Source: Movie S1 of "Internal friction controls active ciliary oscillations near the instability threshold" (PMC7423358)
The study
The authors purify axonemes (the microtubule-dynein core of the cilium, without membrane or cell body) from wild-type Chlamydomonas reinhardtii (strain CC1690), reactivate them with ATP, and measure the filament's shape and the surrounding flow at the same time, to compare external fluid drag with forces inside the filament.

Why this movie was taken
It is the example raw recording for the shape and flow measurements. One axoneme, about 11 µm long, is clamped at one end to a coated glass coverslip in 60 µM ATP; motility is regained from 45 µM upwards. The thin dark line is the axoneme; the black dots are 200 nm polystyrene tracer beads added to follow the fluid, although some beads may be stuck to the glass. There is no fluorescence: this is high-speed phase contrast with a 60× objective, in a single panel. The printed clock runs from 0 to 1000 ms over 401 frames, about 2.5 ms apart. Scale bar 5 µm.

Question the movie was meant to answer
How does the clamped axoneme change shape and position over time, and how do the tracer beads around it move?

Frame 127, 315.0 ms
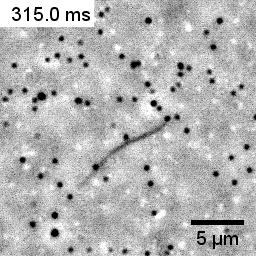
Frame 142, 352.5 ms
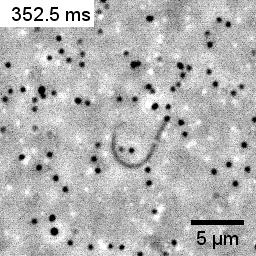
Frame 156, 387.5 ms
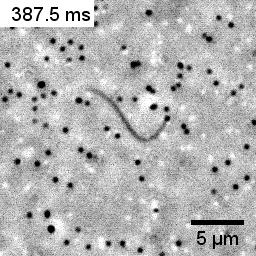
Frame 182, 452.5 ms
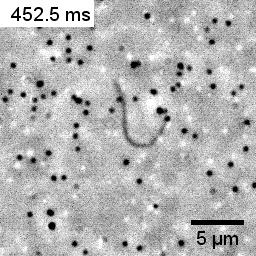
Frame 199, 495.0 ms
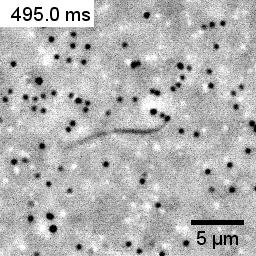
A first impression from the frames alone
A dark composite bead stays in the basal hollow for about eight cycles, then crosses to the outer flank and speeds up. Seen: one unusually dark particle lies in the hollow near the clamp at about 312 ms and drifts only about 2-2.5 µm away by about 800 ms, roughly 0.3 µm per cycle by eye. The shaft then overlaps it (800-855 ms). It is probably the object in the cluster on the outer flank at 942-1000 ms, after about 4 µm more in some three cycles. Inference: the basal hollow may be a slow pocket that leaks fluid outward across the beat path into the faster tipward stream. That would close the circulation described in the summary, whose hollow-side flow was only described as returning toward the clamp. Passage to the outer side in projection requires the bead to go above or below the filament, so the loop may be three-dimensional.

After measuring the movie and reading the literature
Ordinary ciliary flow probably carries one bead outward
One tracer bead (1 of 1 followed through the whole event) lingered near the clamped base of a beating cilium core for about eight beats and was then swept outward at roughly one micrometre per beat, mostly as the filament's own flow plus random jiggling predicts, which shows no closed circulation.

What could not be tested comes first. Bead height was not recorded, there is no second movie, and only 1 bead shows the whole sequence. So neither a route over or under the shaft nor a closed circulation can be shown.

The bead is real. It lies in the hollow beside the clamp at frame 126 and links to about frame 389. Then it meets another bead and becomes one of two spots, so its identity at 1000 ms is open. It is no darker than a typical single bead until about frame 250, so 'composite' is unsafe.

Sampled once per beat, it first moves towards the clamp (1.7 to 1.1 µm), then out to 2.4 µm, with a mean step of about 0.3 µm for eight beats. It then takes steps of 0.6-1.9 µm. The first reader's rates are broadly right, but the crossing is not a single event: the shaft sweeps past the bead several times.

I computed the flow that the measured waveform should drive above a wall, with the drag law the paper supports in Fig. 2. Predicted steps at the bead's positions are 0.05-0.5 µm early and about 0.7-1.9 µm at frames 336-359, so moving towards the faster part of the filament is enough for a speed-up. The method finds flow where there is flow: on 37 other tracks (143 steps) r is 0.76, with reversed drive -0.61, and 64 of 69 sizeable steps go the predicted way.

The model has weaknesses. It is too weak by about a quarter to two-fifths. The exact stay-then-exit appears in only 1-10 of 150 flow runs, depending on assumptions; without flow it appears in 0 of 5000. The bead was chosen for its exit, which makes rarity hard to judge. Shaft contact may help the exit and was not modelled. The length of the early stay needs no flow (4031 of 5000), though its direction is about 2.4 standard deviations from chance.

In the hollow, 2 of 4 other tracks left outward, 1 moved the same way but stayed, and 1 ended nearer the clamp: compatible with a slow outward drift, too few to establish a pocket.

Projected overlap is ordinary with a 1.4 µm depth of focus; another bead is seen on both sides of the shaft in successive beats.

None of the four figures nor the supplement text shows per-beat drift or a bead path. Cycle-averaged tracer drift round one wall-mounted cilium is published for an artificial one (PMC3304323). What remains is a small example on a real axoneme. The authors' roughly 940 recorded beats could settle the per-beat map near the clamp.

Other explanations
1. Random walk alone: explains the length of the stay (4031/5000 within 3 µm at frame 318) but 0/5000 give the stay plus exit and 0/200 the 318->389 move. About 1%.
2. Identity swap: linking and sheets make it unlikely up to 389 (about 5%); after 390 even odds between two spots.
3. Contact or brief sticking to the shaft adding to the fast exit: for, the bead overlaps the shaft at 339-348, 362-365 and 375-387 and the model is too weak; against, the shaft passes on without it each time. No contact test was made; about 10-15% as a material part, compatible with the main explanation.
4. A closed 3D loop joining hollow and tipward stream: not testable without height; the bead is never seen to return. Modelled tracers change height (from 2.0 to about 0.8-1.3 µm), which permits but does not show a loop. Projected crossing needs only passage above or below a 0.2 µm filament within the 1.4 µm depth of focus, and another bead (track 44) is seen on both sides in successive beats. About 5% that this bead is evidence for a loop.

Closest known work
Nearest: PMC3304323 (opened by search terms): one wall-mounted artificial cilium; tracer paths split into periodic motion and cycle-averaged drift that bends round the cilium, mapped with many tracers. Same kind of measurement and result. Different: magnetic rod on a tilted cone. Left as new: one worked example for a real, planar-beating axoneme clamped near-parallel to glass, with a stay near the base and exit across the beat path.
PMC7423358 (source, opened in part): same axoneme and flow, instantaneous fields only.
PMC12779159 (opened by search terms): simulated tracers over cilia; velocity near zero at the base, peaks near the tip; swirls hold particles for a time. Tissue scale.
PMC8387018 (opened by search terms): advection-diffusion capture by one cilium; no tracer path in the passages read.
PMC5845650 (not opened, abstract only): simulated airway transport and mixing.

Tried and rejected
First phase count lost one beat in the gap at frames 170-213. It merged intervals in a check's drift list and shortened the runs of a check (joint event 2-4%); corrected in checks.
Syntax failure, no result.
'Composite' as an early label: not supported.
Automatic crossing count (13 events, 8 tracks including this bead): uncorrected phase, mean shape, and track hops (track 89 misses its bead at 308-317). Not used as a number; track 44 was the one seen by eye on both sides in successive beats.
Post-320 D rising with lag to 5.3 in y: poor phase subtraction in steep flow; only the pre-320 D was used.
Census tracks 74, 76 and 127 lie at or beside the clamp spot and were set aside.
Omitted from the first version and now given: the low joint simulation counts, the census, the reversed-drive control.
Model limits: mean waveform, 3 harmonics, point tracers, no contact, two assumed filament heights, assumed uniform start height 0.3-1.9 µm, one D.

